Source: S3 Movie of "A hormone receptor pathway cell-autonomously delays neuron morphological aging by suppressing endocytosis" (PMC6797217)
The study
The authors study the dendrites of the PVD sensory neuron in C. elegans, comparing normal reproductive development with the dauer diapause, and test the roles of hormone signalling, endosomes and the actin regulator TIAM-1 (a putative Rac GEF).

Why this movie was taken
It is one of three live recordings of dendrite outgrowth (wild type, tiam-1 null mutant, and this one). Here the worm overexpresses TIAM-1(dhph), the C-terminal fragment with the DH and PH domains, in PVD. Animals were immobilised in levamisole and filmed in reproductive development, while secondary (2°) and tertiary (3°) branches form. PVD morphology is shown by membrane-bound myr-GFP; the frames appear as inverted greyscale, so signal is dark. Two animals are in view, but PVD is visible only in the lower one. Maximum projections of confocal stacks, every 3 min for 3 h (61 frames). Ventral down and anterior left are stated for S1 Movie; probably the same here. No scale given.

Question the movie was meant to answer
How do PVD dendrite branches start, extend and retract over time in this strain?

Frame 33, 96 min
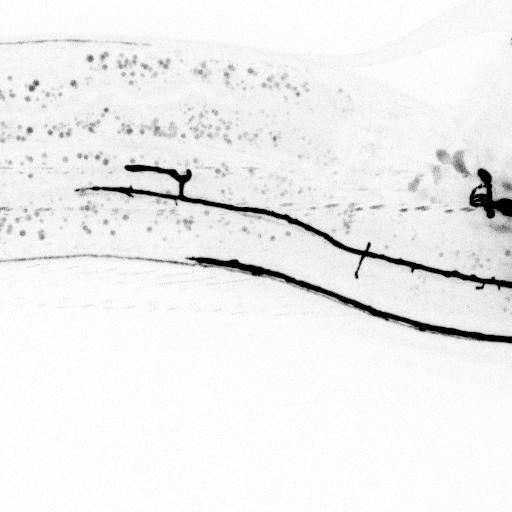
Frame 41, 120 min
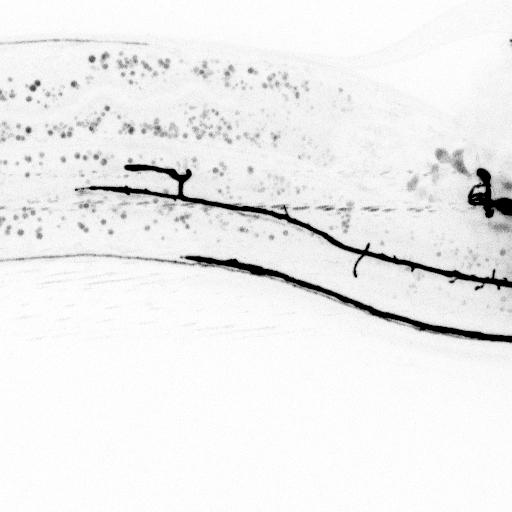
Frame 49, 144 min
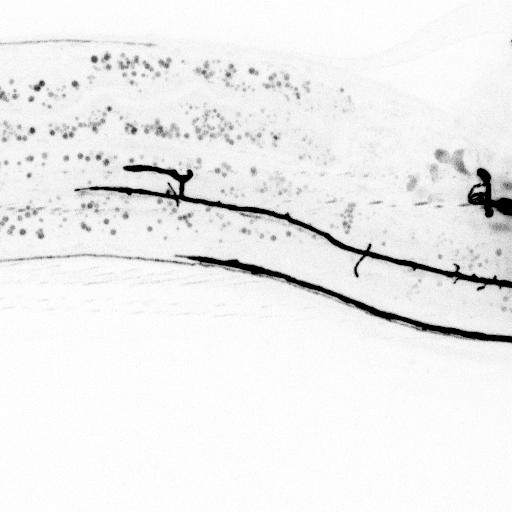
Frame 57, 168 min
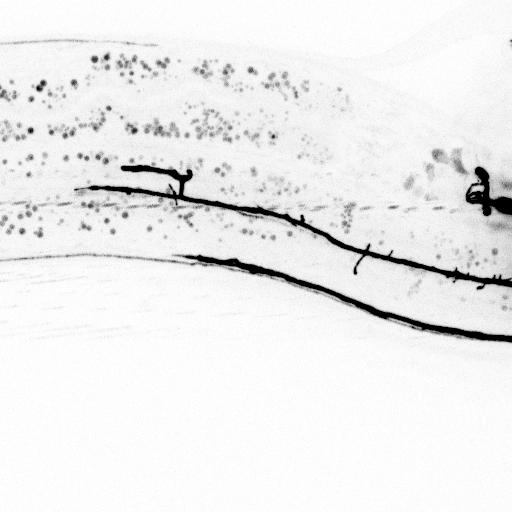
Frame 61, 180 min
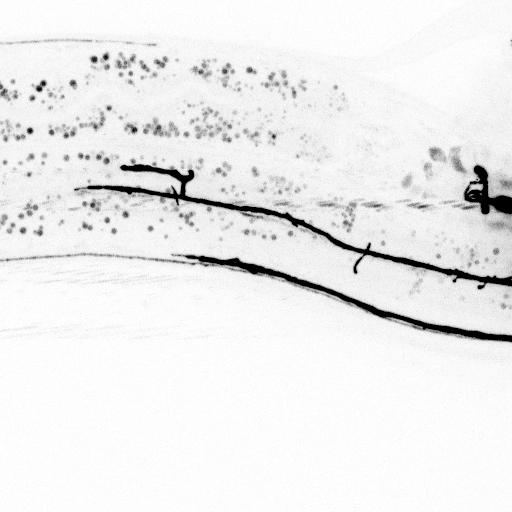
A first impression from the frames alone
Neighbouring dorsal spurs rise as a comb and collapse together within minutes. Seen: at 174 min several closely spaced dorsal spurs stand on one short stretch, and by 180 min only a bump or two remain, while the ventral spurs on the same stretch survive. Dorsal spurs were similarly widespread at 78 min and low by 87 min. Inference: independent spurs would not be expected to rise and fall together, so a local shared signal may act over several spurs, such as a patch of Rac or other actin activity, a calcium event, or membrane supply. Two bursts could still be chance clustering.

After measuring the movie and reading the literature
Brief combs of dendrite spurs, probably chance clustering
On one worm nerve branch a short row of tiny side spurs stood up and shrank within minutes, but the spurs did not start together, and tests found no sign that neighbours vanish together more than distant spurs do, so the row most likely reflects chance overlap of short-lived spurs.

The test that the shared local signal needs came out against it: neighbouring spurs did not start or vanish together more than spurs drawn from elsewhere on the shaft. Imaging with an actin, Rac or calcium reporter cannot be run here, so cause is untested.

PVD is a branched sensory neuron whose 1° dendrite puts out many small filopodia before stable branches form. The comb itself is real, once in this one animal. At f59 four dorsal spurs occupy about 17 px, and by f61 only bumps remain. A ventral spur on the same stretch, the shaft edges and sharpness stay steady, so roll or focus loss is a poor explanation. The earlier episode at 78 min is spread over about 80 px and is not a local comb.

"Rise together" fails: the four comb members first appear at f49, f57 or f58, f59 and f59. Among 36 tracked dorsal spurs, neighbouring births were no more synchronous than after time shuffling (17 pairs against 13.0, p=0.15). Deaths were (23 against 13.0, p=0.011). All six dorsal tracks alive at f59 between x = 450 and 494 end at f59-60. But the death excess is just as clear over the whole measured stretch (p=0.011, and 0.004 with a strict detector), falls to p=0.12 without f57-61, and is absent with a loose detector (p=0.42). When times were kept and positions permuted, deaths gave p=0.15 and births p=0.28. Power for one added birth burst was only 27%, so one rare burst is not excluded.

By eye, combs also appear in one of two tiam-1 null animals in S2, at f47-51 and f54-58, so TIAM-1(dhph) is not required. An automatic test there found no death synchrony and marginal birth synchrony at best (p=0.062), with poor alignment. Wild type and the other null animal showed none in sampled frames, but granules limit that comparison.

The source paper plots initiation and retraction per arbor (Fig 4D-G); the parts read do not treat spacing or synchrony. The nearest paper opened, PMC8290545, shows actin-rich swellings in wild-type PVD giving filopodia of which few persist. Little is left as new beyond the comb's appearance on the 1° shaft.

My reading (inference, about 72%) is chance overlap of short-lived filopodia on an active stretch. A shared seed patch (15%) would be known biology. Coordinated withdrawal, the only novel part, gets about 6%. Imaging at 10-20 s with an actin reporter, continued past the collapse, would decide.

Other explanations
1. A local actin-rich swelling seeds several filopodia. For: described in wild-type PVD (PMC8290545); low shaft bumps persist at x near 455 and 473. Against: births not synchronous and not local; no actin reporter. About 15%, and known in kind.
2. A shared retraction signal (Rac, calcium, membrane supply). For: 6 of 6 dorsal tracks at x = 450-494 end at f59-60; death-pair p=0.011. Against: the excess is not local, rests largely on the last frames, vanishes with the loose detector, and ventral spurs on that stretch survive. A whole-shaft dorsal version is not tested with a sensor. About 8%.
3. Roll, focus or display artefact. For: thick saturated shaft in projection; deaths grouped along the whole stretch could come from small frame-wide changes. Against: steady shaft edges, ventral heights and sharpness; individual spurs resolved. About 5%.

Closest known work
Nearest: PMC8290545 (opened): in wild-type L3 PVD, actin-rich swellings precede filopodia growing in various directions, and only a subset is stabilised. Same: neuron, myr-GFP, transient filopodia from local sites. Differs: mainly growing 4° branches, no synchrony test, not this strain. What is left as new: only a visible comb on the 1° shaft in one TIAM-1(dhph) and one tiam-1 null animal, without evidence of coordination.
PMC6168249 (opened at passages): fly dendrite actin blobs stall where branches form; single sites.
PMC12516318 (opened at passages): Spire-dependent actin burst before filopodial outgrowth in fly c4da neurons; single initiations.
PMC4559444 (opened at passages): primer on Ca2+/CaM-Cobl actin patches; a mechanism lead only.
PMC6370339 (opened at passages): TIAM-1 shapes PVD through F-actin without GEF activity; weakens a simple Rac-patch reading.
A search for coordinated filopodial bursts and collapse gave no direct match (titles and openings only).

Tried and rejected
A first trace followed the ventral nerve cord and was discarded; a second lost the shaft at f60-61 and was replaced. Roll, defocus and repeated frames were tested and not supported. A subset test from f30 on gave lower p values (0.0075 for spurs alive in 60 px, 0.054 for 25 px, births 0.059-0.28), but it selects the window around the flagged event. A 50 px, 2-frame death window gave p=0.014, one of eight tried; strict 50 px death pairs gave p=0.001, but the same set gave p=0.16 in the locality test. Short-range coordinated retraction was my earlier favoured novel case and was downgraded after a check. The S2 automatic tracks drift in x and are not relied on.

